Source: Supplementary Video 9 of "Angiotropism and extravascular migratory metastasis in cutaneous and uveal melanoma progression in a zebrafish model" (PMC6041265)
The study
The authors study how human cutaneous and uveal melanoma cells behave around blood vessels, in co-culture with endothelial tubules and after injection into zebrafish embryos.

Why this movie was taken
It is a zoomed-in version of Supplementary Video 8, from the uveal melanoma xenograft experiment. About 300 to 500 human uveal melanoma cells (OMM 2.3-GFP, according to the matching figure) were injected into the yolk sac of a Tg(kdrl:Hsa.HRAS-mCherry) embryo at 2 days post fertilization, and the embryo was then kept at 34 °C. Green: GFP in the melanoma cells. Red: mCherry in endothelial cells, marking the zebrafish blood vessels. The matching figure identifies the vessel in this region as an intersegmental vessel. Single panel; live, anaesthetised embryo in agarose; confocal z-volumes, 40x water objective, one acquisition every 20 min for 8 h, starting from 30 h after injection. No clock or scale bar is visible in the frames supplied.

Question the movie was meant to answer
Where are the melanoma cells relative to the vessel, and do their position and shape change over time?

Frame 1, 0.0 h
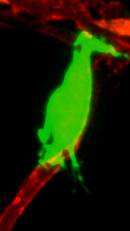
The system is a human uveal melanoma graft meeting a living zebrafish vessel. An intersegmental vessel is a narrow endothelial tube that crosses the trunk between somites and joins a larger dorsal vessel, the dorsal longitudinal anastomotic vessel (PMC8977097). Its membrane-targeted mCherry outlines the endothelium, so the free stretch below the tumour shows two bright walls flanking a dimmer lumen. Melanoma cells injected into the yolk must leave it to reach such a site, by the circulation or by migrating through tissue; this movie starts too late to show which. It asks whether cells here stay inside the tube, cross its wall or spread along its outer surface, as pericytes normally do.

At 30 h after injection, GFP-filled melanoma occupies the junction between the intersegmental vessel and the larger vessel. It is one large cell or several tightly apposed cells; no boundary is resolved. The vessel does not open out around this wide body: it continues past it as a thinner, dimmer two-walled tube along one flank, and the opposite flank has no endothelial wall of its own. The bulk of the tumour therefore probably lies against the outside of the vessel. One end branches along the larger vessel, while the other grips the tube and sends fine, filopodium-like processes into unlabelled tissue, probably probing matrix. A projection cannot exclude a small part inside the lumen, and one frame cannot show movement.

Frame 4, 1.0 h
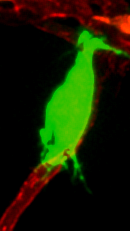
The melanoma holds its station on the vessel while remodelling its edges, as an anchored, motile cell or cell group would. The main body keeps its elongated shape with the vessel still running along its flank, so there is no net migration in this hour. At the gripping end, faint GFP-filled extensions cross the intersegmental tube beyond the collar by 0.3 h, and by 0.7 h one tip projects past the tube's opposite wall into unlabelled tissue. They are probably actin-driven protrusions. Because a tip emerges beyond the endothelium, that extension most likely runs over the tube's outer surface; reaching the same place from within would require crossing a wall.

Other processes turn over. The longer of the two fine processes in the unlabelled tissue persists, while the shorter one is largely gone by 1.0 h. The arm along the larger vessel narrows but keeps its thin tip, suggesting that cytoplasm is drawn back while the tip stays attached. A very faint new filament arcs from the tumour's neck into tissue away from the vessel, again favouring an extravascular position.

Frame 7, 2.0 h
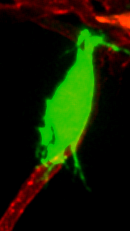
The melanoma stays anchored to the vessel and redistributes cytoplasm and protrusions around a nearly stationary body. Along the larger vessel, the arm's broad base is drawn back between 1.0 and 1.3 h, leaving a thin strand. Its swelling stays in nearly the same place and looks fuller from 1.7 h, so this is probably cytoplasm pooling in an attached process rather than the arm advancing.

The flank facing unlabelled tissue becomes more active: its mid-portion sprouts a small angular projection by 1.7 h that persists, probably local actin-driven protrusion. At the gripping end, a patch of mCherry-labelled endothelium that melanoma cytoplasm partly covered at 1.0 to 1.3 h is exposed again between the collar and the longer fine process. Extensions over the intersegmental tube persist, one tip again showing beyond its far wall at 1.7 h, without lasting further advance.

The neck filament is still present, supporting an extravascular position. The vessel alongside the body looks dimmer, but its mCherry fluctuates relative to the free tube and both walls can still be followed, so this does not show wall loss.

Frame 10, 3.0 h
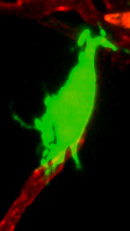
The melanoma shifts its exploratory effort to the flank facing unlabelled tissue while its body stays anchored to the intersegmental vessel. A faint, curved filament emerges from that flank by 2.3 h; by 3.0 h its base is a thick stub and its shaft is brighter, as if cytoplasm is filling an initially thin, probably actin-based process. The flank also becomes more lobed. Because this filament reaches well away from labelled endothelium, it strengthens the case that part of the tumour is extravascular.

Other probes withdraw: the long process at the gripping end shortens to a stout stub, mostly after 2.3 h, and the neck filament fades to a remnant. Along the larger vessel, the arm's base refills from 2.7 h and widens along the old strand, so the attached thread probably guides cytoplasm back outward, reversing the earlier withdrawal. A beaded process beside it now points toward the larger vessel. The collar does not advance along the tube, so protrusions are turning over without net migration.

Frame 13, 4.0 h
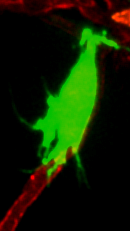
The melanoma renews its exploration of the tissue around the vessel while its body stays anchored. At the gripping end, the stub left by the earlier withdrawal regrows: it thins and lengthens from 3.3 h and is forked by 4.0 h, probably as new actin bundles extend from a persistent base. A fine process also appears beside the collar at 3.3 h, reaching past the endothelial edge into unlabelled tissue. Over the intersegmental tube, the extension fills with cytoplasm and is a stout finger lying across the vessel by 3.7 to 4.0 h, although its tip reaches no farther. On the flank, the curved filament lengthens but thins as its base stays thick, and a second filament on the neighbouring lobe, bright but short at 3.3 h, is longer and finer by 4.0 h. The slit between the lobed margin and body widens, which could mean separating processes or a cell boundary.

Near the larger vessel, the beaded process shrinks to a small knob while the arm keeps its reach. The vessel remains traceable along the tumour's flank, with fluctuating signal but no sign of wall loss.

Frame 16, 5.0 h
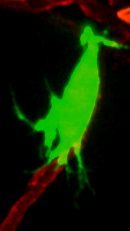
The melanoma shifts its protrusive effort from the vessel to the surrounding tissue while its body stays anchored. Over the intersegmental tube, the stout GFP-filled extension is blunt by 4.3 h, is reduced to a small bead near the collar by 4.7 h and is a short stub by 5.0 h, probably because its adhesions let go and cytoplasm flowed back. Filling that process therefore did not lead the cell along the vessel in this direction.

Meanwhile the forked process beside the collar grows steadily into a longer, branched arbor, and a second process, faint at 4.3 h, thickens and branches next to it. Both reach beyond the endothelial edge, supporting an extravascular position; actin polymerisation probably drives them. On the flank, the curved filament brightens and swells partway along by 5.0 h, probably a packet of cytoplasm entering a persistent process. The vessel still runs along the opposite flank, and the collar does not advance.

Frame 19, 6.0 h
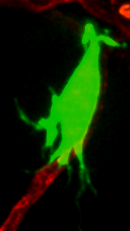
The melanoma keeps probing the tissue beyond the vessel while its body stays anchored. The longest branch of the arbor beside the collar lengthens step by step into a very thin thread, so growth there continues, probably by actin polymerisation at the tip. Other processes are pulling back: the upper flank filament brightens at 5.3 h but is a short stub by 6.0 h, and the curved one shortens slightly as its swelling spreads out.

Along the larger vessel, the arm's base narrows and its tip thins into a bead that looks almost detached by 6.0 h. It could be a retraction remnant or still be joined by a thread too faint to see. The slit between flank lobe and body deepens, but shows no clear separation into two cells.

The faint line standing slightly apart from the upper body is the vessel's far wall; its near wall still runs along the tumour margin, so contact is kept. Below the collar, mCherry becomes more punctate and the dim lumen less distinct as the free tube slims by roughly a tenth. This could be narrowing or tilting; flow cannot be judged.

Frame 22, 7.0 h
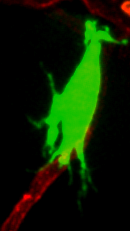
The melanoma keeps exchanging one exploratory process for another while its body stays anchored. On the flank, the upper filament regrows from its stub, faint at 6.3 h, then thicker and longer by 7.0 h, as the neighbouring curved filament shortens to a kinked remnant, mostly after 6.7 h. They may draw on a shared pool of actin and membrane, though independent turnover would look the same. Beside the collar, the arbor's longest thread fades and shortens while its stouter branches remain, so its earlier extension did not lead to cell advance.

Along the larger vessel, the bead brightens and swells at 6.7 h, then shrinks as the arm thins to a thread still reaching it. The bead therefore appears to be attached, and cytoplasm probably pulses through a persistent process. The tumour's tip there also becomes ragged with small projections.

Paired walls are clearer along the lower tube again, but the tube stays about as slim as at 6.0 h. The return of a visible lumen therefore does not mean that the vessel has widened.

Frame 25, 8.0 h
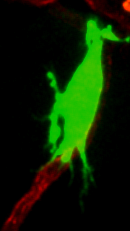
The melanoma ends the movie still anchored to the vessel, with its exploratory processes cycling rather than moving the cell. The upper flank filament that had just regrown gathers into two beads by 7.3 h, with faint splayed tips still beyond them. The beads swell by 7.7 h and persist as the tips shorten, probably because cytoplasm and slack membrane collect as the actin core shortens; blebbing could look similar. The curved filament almost vanishes at 7.3 h, re-extends faintly at 7.7 h and fades again. The slit beside the flank lobe extends upward, and the bridge above it looks thin and dim at 7.7 h but is fuller at 8.0 h, so the lobe does not separate.

At the larger vessel, the ragged tip smooths into a knob by 7.7 h, while the arm thickens again and its bead remains. The arbor beside the collar keeps its main branches; its longest thread extends again at 7.3 to 7.7 h and is shorter at 8.0 h.

Over 8 h the body neither travels along the tube nor leaves it. The intact vessel alongside it, and processes reaching beyond the endothelium, support a perivascular position outside the vessel, though the projection cannot exclude a small intraluminal portion.

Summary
Human melanoma labelled with GFP sits at the junction of a zebrafish intersegmental vessel and a larger dorsal vessel, as one cell or several unresolved ones. The body stays anchored beside the endothelium while processes extend, swell, thin and retract, probably through actin turnover, adhesion and cytoplasmic flow. At 0 h (30 h after injection) it is elongated along the vessel, branching at the large-vessel end and gripping the tube at the other. From 0.3 h it extends across the tube; this process fills out by 3.7 to 4.0 h and collapses between 4.3 and 5.0 h. From 2.3 h, filaments grow from the flank facing unlabelled tissue; by 8.0 h one has become beaded and the other has almost gone. Beside the collar, a process shortens by 3.0 h, regrows into a branched arbor by 5 to 6 h, then its longest thread shortens, re-extends and shortens again. The arm at the larger vessel repeatedly thins and refills. The dorsal end of the tumour rises with the larger vessel while the collar stays in place, and neighbouring dorsal vessels in the wider view rise too, so this shift is probably embryo growth, not migration.

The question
The movie largely answers this. It clearly shows close, lasting association: the tumour lies along the intersegmental vessel from 0 to 8.0 h. The mCherry signal shows the vessel continuing past the body as a thin tube with two walls along one flank, with no endothelium around the tissue-facing side. By contrast, in the wider view of the same embryo, a rounded GFP-positive cell that appears to lie inside a neighbouring vessel distends it and has endothelium on both sides. Processes reaching beyond labelled endothelium, clearest at 0.7, 4.0 and 6.0 h, agree with this. The tumour is therefore most likely perivascular, as the authors' caption for the wider movie also states, though these projected views cannot exclude a small intraluminal portion. Relative to the vessel, the body makes no net advance, although its edges keep changing; compare 2.0, 4.0, 6.0 and 8.0 h. No wall crossing is seen. The movie supports perivascular attachment and shape change, but not migration along the vessel or the route of arrival.

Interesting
First, the melanoma edge beside the vessel stays smooth while the opposite flank and gripping end protrude. Contact with endothelium or its basement membrane might polarise the cell. I am confident of the asymmetry, but not of its cause. Imaging F-actin and laminin, then blocking integrins, would test this.

Second, the vessel beside the tumour keeps two walls but is dimmer and, at the start, roughly two-thirds as wide as the free tube. The free tube itself slims by about 15% over the movie, mostly after 5 h, while a neighbouring vessel does not. The tumour could compress or stretch the vessel, or flow and local vessel shape could differ. Confidence in any cause is low, because depth and the steady fading of mCherry across the whole field matter. Orthogonal sections, a plasma tracer and blood-cell imaging would separate them.

Third, processes form beads that swell and shrink, at the larger vessel (6.0 to 8.0 h) and on the flank (7.3 to 8.0 h). They may be cytoplasmic pulses, membrane pearling during retraction, or blebs. Beading is clear, its mechanism uncertain. Faster imaging with membrane and actin reporters, plus myosin inhibition, could distinguish them.

